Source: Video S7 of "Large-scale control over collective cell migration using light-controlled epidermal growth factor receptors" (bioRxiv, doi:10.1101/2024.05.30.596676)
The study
The authors use OptoEGFR, a membrane-targeted, light-controlled EGF receptor that clusters under 450 nm blue light, in human RPE-1 retinal pigment epithelial cells, and ask how patterned light affects cell movement in tissues.

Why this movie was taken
It tests which processes matter for the response to local light. Confluent circular tissues (about 3 mm) in serum-free medium receive a small central spot of light (200 µm in the caption, 100 µm in the main text; not drawn in the frames), except the panel labelled Unilluminated. Grey signal is presumably FusionRed, which tags OptoEGFR. Left block: Unilluminated, No inhibitor (top); TAPI-1 (ADAM17), N-Blebbistatin (myosin contractility) (bottom). Right block: No inhibitor, Cobimetinib (MEK), Gefitinib (EGFR) (top); Go 6976 (PKC), MK2206 (Akt), PI-103 (PI 3-kinase) (bottom). Straight dark bands are probably image-tile seams. Clock hh:mm after stimulation, 00:00 to 11:20, 10 min per frame. Scale bars 500 µm.

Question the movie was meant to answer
How do cells in the tissue respond over time to a local light spot, and does each inhibitor alter that response?

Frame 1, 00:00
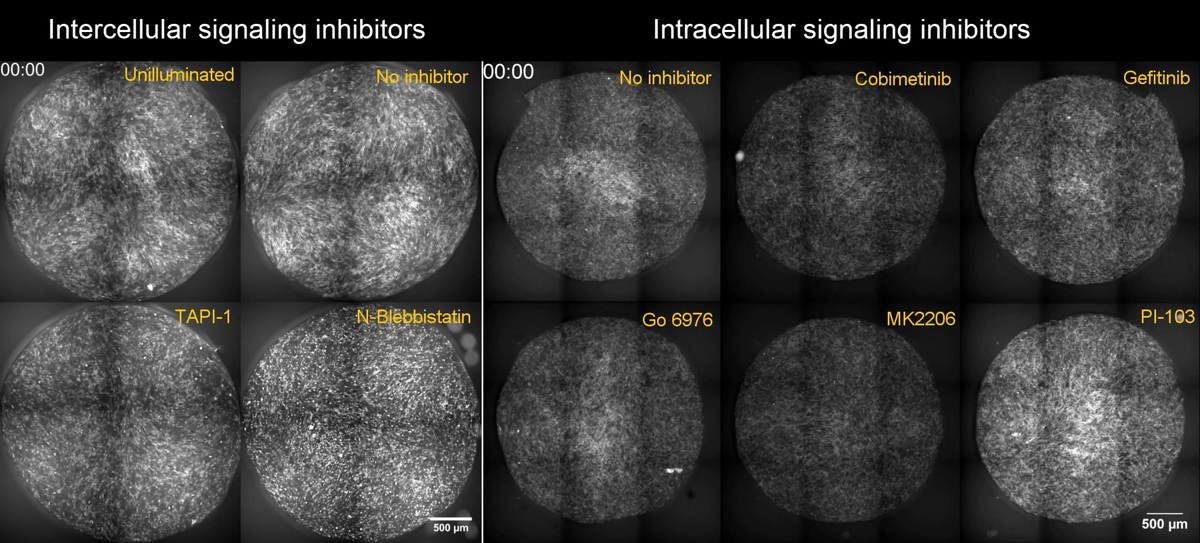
Each disc is a resting, confluent RPE-1 monolayer in serum-free medium, so growth-factor signalling should be low and any cell movement mostly undirected. The cells fill each disc to its rim with no visible gap. In the uninhibited tissues and with TAPI-1 they are elongated and lie parallel in swirling domains, as crowded, spindle-shaped cells often do.

Blue light clusters OptoEGFR, which should let the receptors' kinase domains activate one another without ligand. EGFR normally feeds Ras–MEK–Erk, PI 3-kinase–Akt and PLCγ–PKC, pathways that control protrusion, adhesion and contractility. A small lit patch could also recruit dark neighbours in two ways: ADAM17 can shed EGFR ligands that activate the next cells, and myosin can pull on them through junctions. The inhibitors separate these routes, with gefitinib testing EGFR kinase activity itself.

At 00:00 no tissue has a clear light-specific accumulation or clearing at its centre. Brighter central areas occur even in the unilluminated disc, so they probably reflect uneven expression, cell density or tile shading. Blebbistatin-treated cells already look more punctate and less aligned, probably because the drug was added beforehand and myosin tension, which helps maintain cell shape, is reduced. A response would appear as cells moving relative to the spot.

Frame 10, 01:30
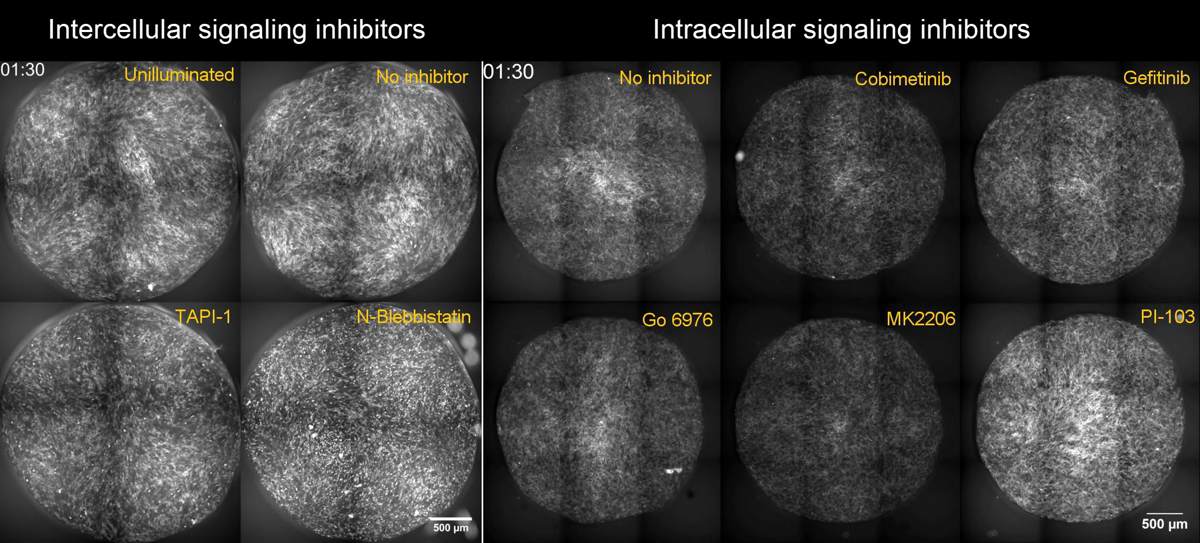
Lit cells have started to gather neighbours in most tissues, while the discs as a whole stay put. By 01:30 the central OptoEGFR signal has risen 20–45% relative to its surround in the uninhibited, cobimetinib, Go 6976 and MK2206 discs, and equally in the uninhibited, TAPI-1 and blebbistatin discs of the intercellular set, where dark seams make it hard to see. It builds steadily from the first frames and is easiest to see in the evenly dim MK2206 disc. Gefitinib, PI-103 and unilluminated tissues gain almost nothing, which fits a need for EGFR kinase activity and probably PI 3-kinase.

Receptor clustering or a light effect on the fluorophore could brighten a spot without movement, but cells 100–200 µm from the centre also drift inward, on average by 2–8 µm in the first hour, in every tissue that forms a patch. No such drift appears in the other three. Crowding by movement is therefore the better reading, and ADAM17, strong myosin contraction, MEK, PKC and Akt do not seem essential for its onset.

Blebbistatin-treated cells also lose some of their bright, rounded look across the disc, probably flattening again as they adjust to low tension.

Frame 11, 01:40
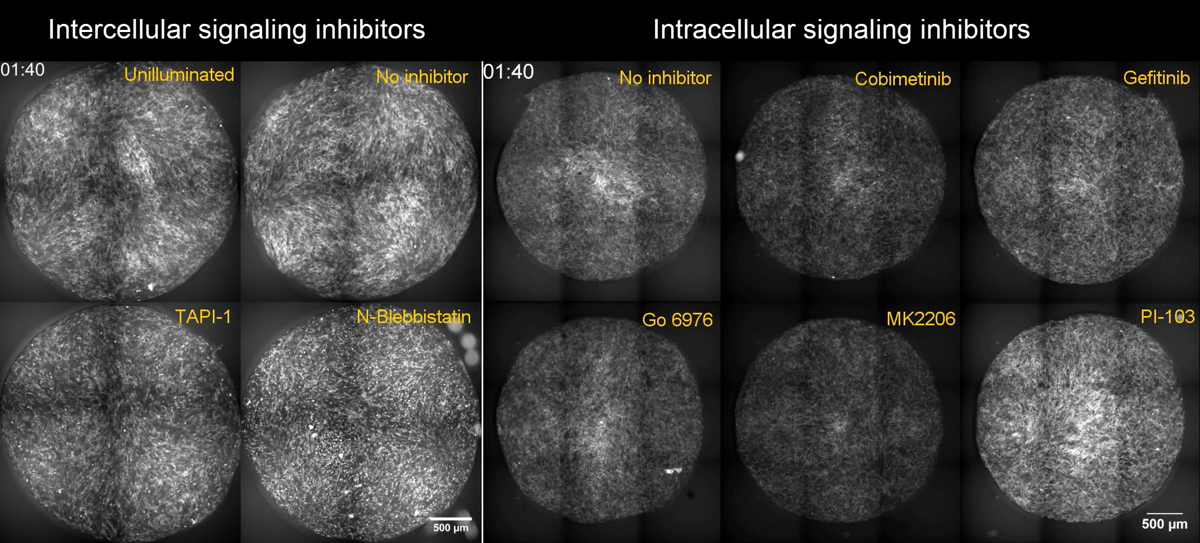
The monolayers barely rearranged in these ten minutes. The central OptoEGFR patches in the lit, responding discs persist and gain only a few percent, so they are not single-frame flicker, and the gefitinib disc still shows no comparable focus. The unilluminated tissue keeps its bright, aligned domain beside the centre in the same place, a reminder that a bright area near the middle is not by itself a light response.

This apparent stillness is expected even though cells are moving. The neighbours have been drifting inward at only a few micrometres per hour on average, so one interval would shift them by a micrometre or less, too little to resolve at this scale. In other systems, optogenetic receptor clustering and Erk activation take seconds to minutes, so a patch that keeps building for over an hour more probably reflects slow crowding or shape change than clustering alone.

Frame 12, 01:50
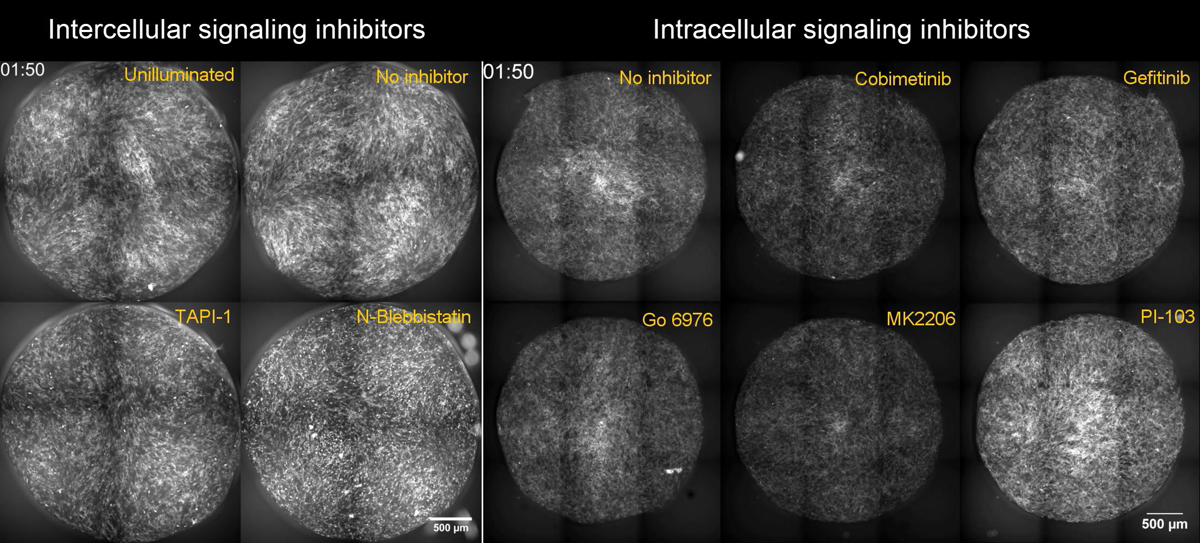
The monolayers again made no resolvable rearrangement in one interval, but the response already involves more than the lit cells. The OptoEGFR foci in the uninhibited, cobimetinib and MK2206 discs persist and edge upward, fainter ones do so in Go 6976, TAPI-1, blebbistatin and the intercellular control, and gefitinib-treated cells still form none.

The rim cells of the unilluminated, TAPI-1 and blebbistatin tissues have probably not started to spread: the faint halo outside their borders comes and goes between frames, even without light, so an optical shift is more likely than migration. Behind it, the aligned domains keep their positions.

Neighbours within about 300 µm of the spot have been moving slowly inward since the start, whereas cells farther out show no consistent inward drift or reorientation. That fits a signal or force that acts on the lit cells and fades over several cell lengths.

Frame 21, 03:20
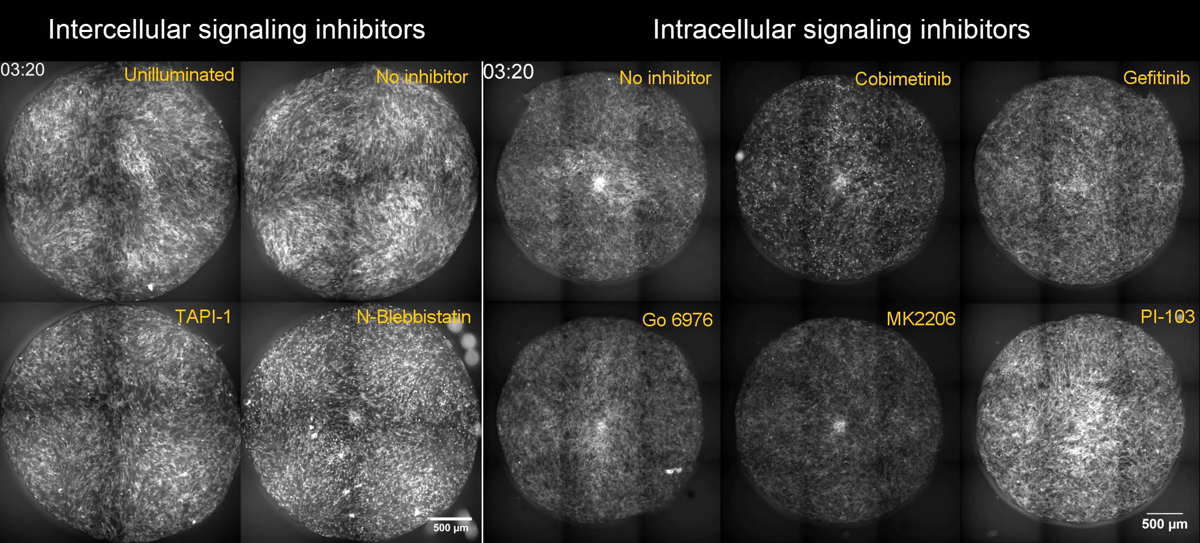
Lit cells continue to gather neighbours into the spot. In the uninhibited disc of the intracellular set the OptoEGFR focus grows brighter and more compact over these 90 minutes, and the MK2206 focus sharpens most. Go 6976's small focus now stands out, so PKC, like Akt, seems dispensable. The intercellular set follows: blebbistatin-treated cells build the strongest patch, the TAPI-1 centre now exceeds its surround, and their uninhibited control grows a faint, ragged one. ADAM17 shedding and strong myosin contraction are therefore probably not needed; protrusive crawling could suffice. Ordinary blebbistatin is inactivated by blue light, although its para-nitro form is not (PMC4886532), so relief of inhibition inside the spot remains possible.

Cobimetinib keeps a looser patch, while from about 02:00 bright dots multiply across its whole disc, probably cells rounding up under MEK inhibition. Because this happens far from the light, it is a drug effect rather than part of the response.

Gefitinib and PI-103 still show no focus and no inward drift. The unilluminated domains stay put, and the rim halo vanished without spreading, supporting an optical cause.

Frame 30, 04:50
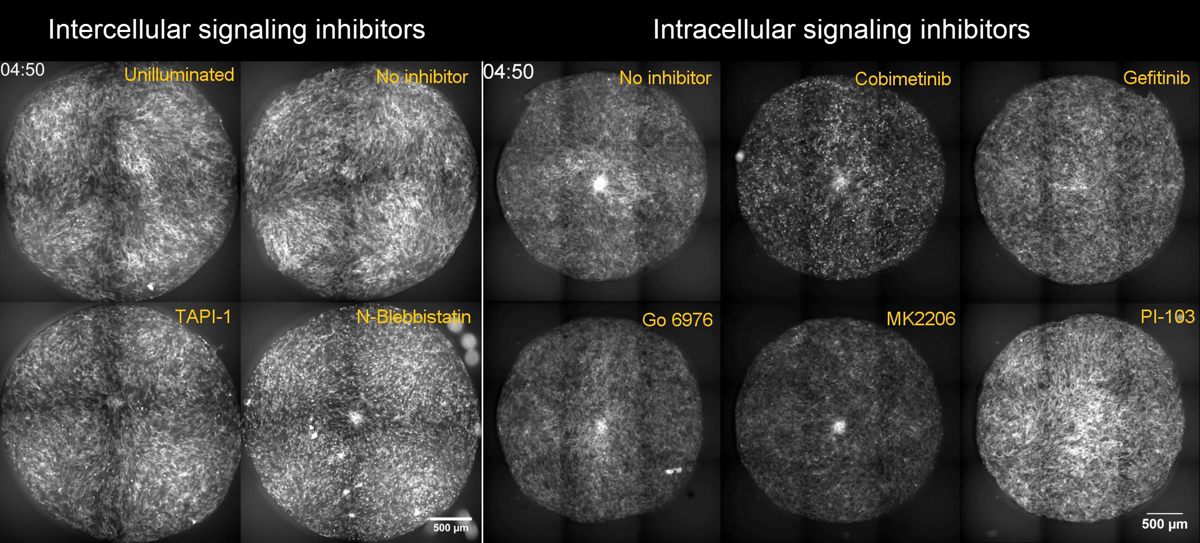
Lit cells keep gathering neighbours in both sets. The blebbistatin focus brightens steadily over these 90 minutes, and the fainter patches at the centre of the TAPI-1 disc and its uninhibited control become easier to see. If these are accumulating cells, neither ADAM17 shedding nor strong myosin contraction is essential. Blebbistatin's clearer focus may mean that low-tension neighbours resist inward crawling less, though seams dim these centres.

In the intracellular set, the uninhibited focus broadens slightly, MK2206's becomes much brighter, and Go 6976's still grows. Cobimetinib's patch nearly stops gaining as the bright, rounded dots about double across its disc and inward drift around it falls close to zero, so failing cell health may be limiting recruitment. Gefitinib-treated cells still form no focus, strengthening the case for EGFR kinase activity. PI-103 also shows none, and its cells show no clear drift toward the centre, a sign that does not depend on its bright background. With Akt apparently dispensable, PI 3-kinase could act through Akt-independent routes such as Rac-driven protrusion; in lens wound healing, closure needs PI 3-kinase p110α but not Akt (PMC9658457).

The unilluminated tissue forms no focus, and distant cells elsewhere show no obvious reorientation.

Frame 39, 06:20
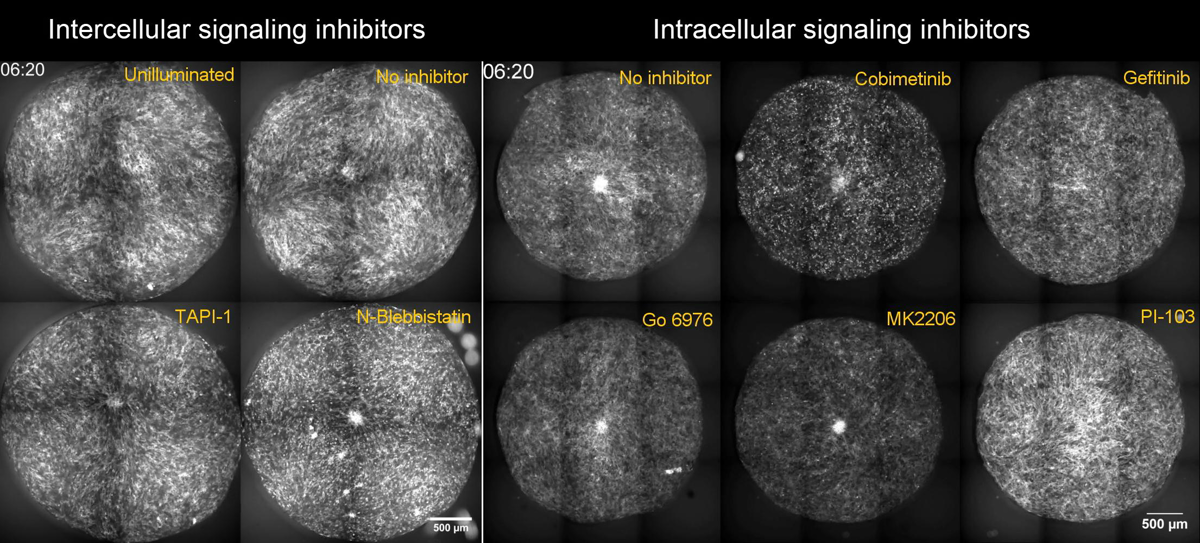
Cells next to the lit spot point toward it more clearly, which supports inward movement over simple receptor brightening. Around the TAPI-1 focus, the short radial streaks of elongated cells, present in weaker form earlier, strengthen over these 90 minutes while the focus itself brightens. They reach about 300 µm from the centre. Pulling through junctions or directed crawling could both align cells this way, and with TAPI-1 present ADAM17 shedding seems unnecessary for this local recruitment.

The uninhibited intercellular focus also becomes more distinct. The dark area around it was largely there at 00:00, where tile seams cross, so it says little about thinning. Around the uninhibited intracellular and MK2206 foci, the ring of neighbours is losing signal relative to the rest of the tissue, a better sign that cells there are thinned or drawn away, though the same slow fading in unlit and gefitinib tissues makes the excess small.

MK2206, blebbistatin and Go 6976 foci still brighten, the first two more slowly than before, and saturation hides further gain in the uninhibited intracellular disc. Cobimetinib's patch becomes rounder without brightening. Gefitinib-treated cells show a thin, bright central streak, and neither they nor PI-103 form a compact focus. The outer tissue keeps its domains and rim.

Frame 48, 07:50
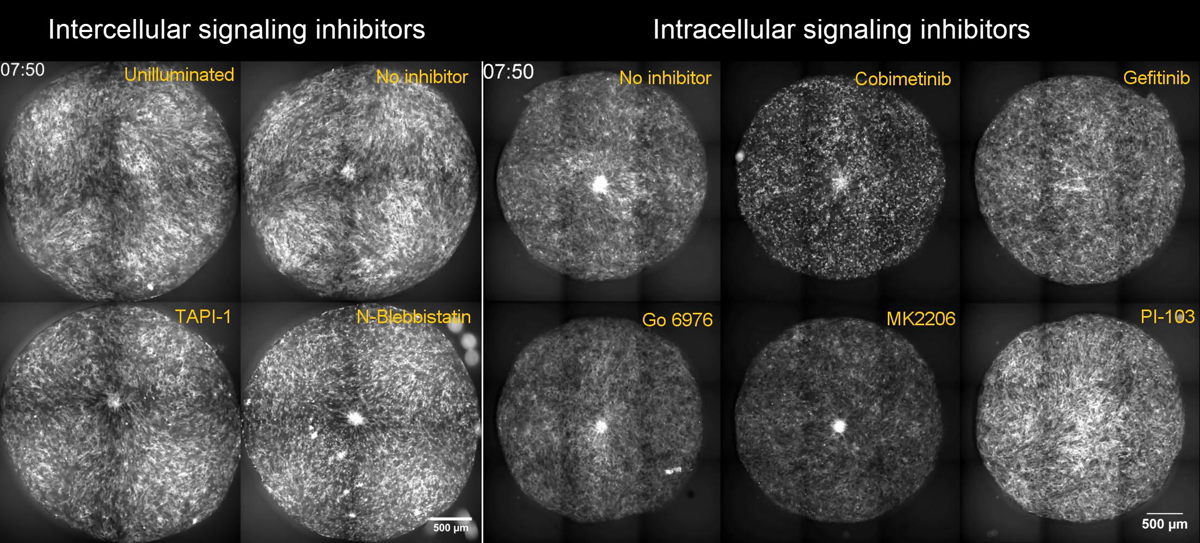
Cells around the spot are still being drawn inward, most clearly in the TAPI-1 tissue, where accumulation is now at its fastest. Its focus becomes brighter and more compact over these 90 minutes, while the radial streaks stay strong within about 300 µm and do not extend measurably farther. Neighbours are probably stretching as they point inward, though the seams crossing there exaggerate the darkness between streaks. The uninhibited intercellular focus brightens at a steady pace. Because ADAM17 inhibition leaves this alignment intact, pull through junctions or direct crawling remain more likely than shed ligand as the local cue.

Cobimetinib's patch brightens again a little and keeps a ragged, granular outline, so cells can still gather without MEK activity even as much of the disc is covered with bright, rounded dots. The blebbistatin, Go 6976 and MK2206 foci brighten only slowly, and the uninhibited intracellular one is largely saturated, so its accumulation cannot be read from brightness.

The gefitinib-treated cells' central streak lengthens to nearly 400 µm. It remains a thin line and cells around it do not move inward, so local alignment explains it better than weak residual signalling. PI-103 still shows no compact focus, and the unilluminated domains hold their positions.

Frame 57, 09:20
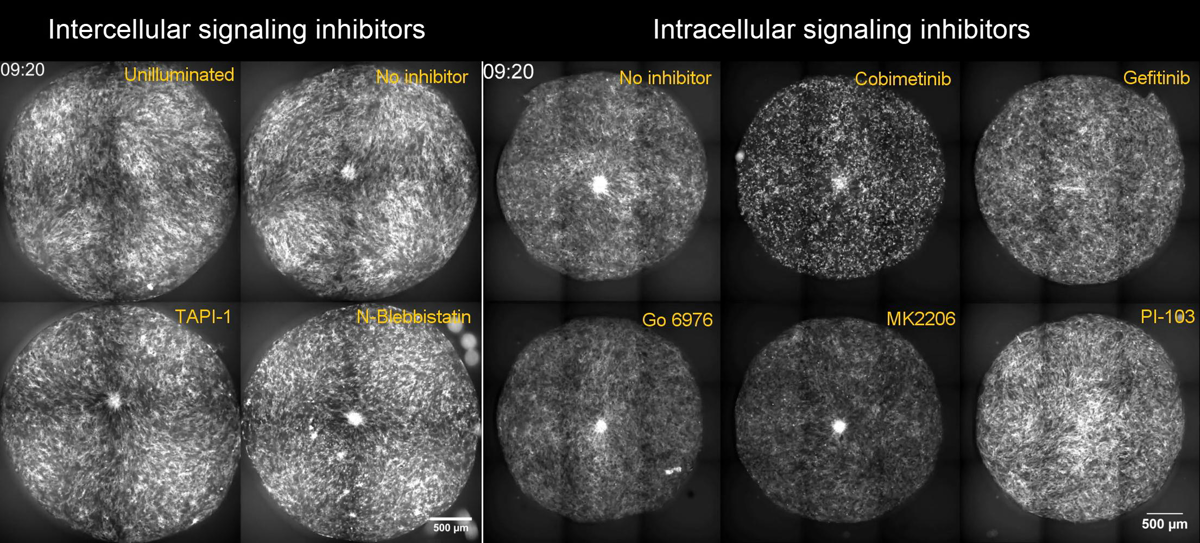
The gathering is slowing in most tissues but has not stopped. The blebbistatin, Go 6976 and MK2206 foci brighten by only a few percent over these 90 minutes and the blebbistatin and MK2206 ones widen slightly, as does the uninhibited intracellular one. All four are at least partly saturated, and neighbours 100–300 µm away still drift inward at about 1–4 µm per hour early in this interval. Crowding may increasingly resist new arrivals, or receptor signalling may be adapting; the movie cannot separate these.

TAPI-1-treated cells and their uninhibited control, whose foci are barely saturated, show the process best: both keep brightening at nearly steady rates. The TAPI-1 focus also tightens, and its radial streaks persist without becoming stronger, so neighbours are probably still entering with ADAM17 inhibited.

Cobimetinib-treated cells hold a granular patch that gains little while bright, rounded dots go on increasing across the disc, so poor cell health rather than lost attraction may limit it. The gefitinib streak shortens slightly instead of rounding up, which favours chance local alignment over weak residual signalling. PI-103 and unilluminated tissues still form no compact focus.

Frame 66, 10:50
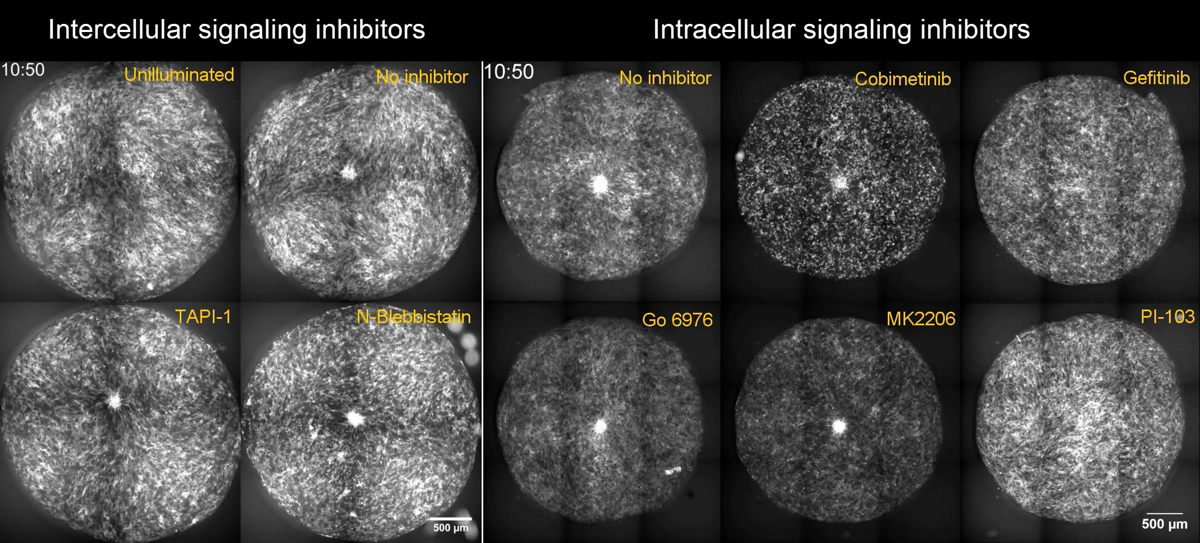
The lit tissues keep their gathered cells at the spot, and recruitment continues slowly where it can still be read. The uninhibited intercellular and TAPI-1 foci brighten further over these 90 minutes, and radial streaks persist around TAPI-1, so neighbours probably remain under directed pull or keep crawling inward without ADAM17 shedding. The uninhibited intracellular, blebbistatin, Go 6976 and MK2206 foci change by only a few percent and are partly saturated. Inward drift around most foci is now weaker than in the first hours, though still clear in blebbistatin. The gathering is therefore sustained rather than a brief pulse.

Cobimetinib-treated cells now form a somewhat brighter, rounder patch, while the number of bright, rounded dots across the disc levels off. This argues against MEK being needed for attraction itself: blocking it may only slow or weaken accumulation.

The gefitinib streak becomes a little shorter and fainter but is still visible, further supporting local alignment. Gefitinib and PI-103 tissues still lack a compact focus and a sustained inward drift, pointing to EGFR kinase activity and probably PI 3-kinase as the main requirements. PI-103 also inhibits mTOR, however (PMC5542187). The unilluminated domains remain in place.

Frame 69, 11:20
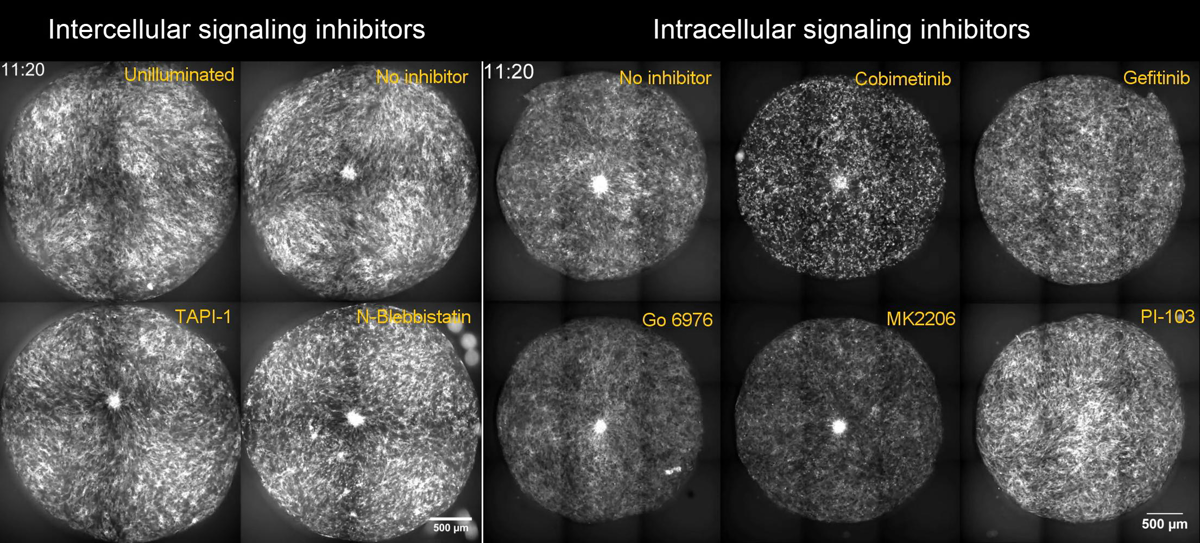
The lit tissues end the movie with gathered cells still held at the spot, and no focus visibly grows, spreads or disperses over these 30 minutes. The uninhibited intercellular and TAPI-1 foci, which are barely saturated, gain only about 2%, too little to see, and blebbistatin and TAPI-1 neighbours still drift inward at about 2 µm per hour. The tissues are therefore probably approaching a balance between recruitment and crowding resistance rather than having reached it. Cells could also be exchanging within the foci without showing it.

Cobimetinib-treated cells keep the brighter patch they had at 10:50, with a granular edge, so MEK activity is not needed to hold the gathered cells, although it may aid dense packing or keep the tissue healthy enough to supply them.

Overall, accumulation survives inhibition of ADAM17, myosin, MEK, PKC or Akt, assuming each drug worked, whereas gefitinib and PI-103 tissues end without a compact focus. The simplest reading is that EGFR kinase activity, probably through PI 3-kinase, drives local protrusion and inward crawling rather than long-range ligand relay. The unilluminated domains remain in place.

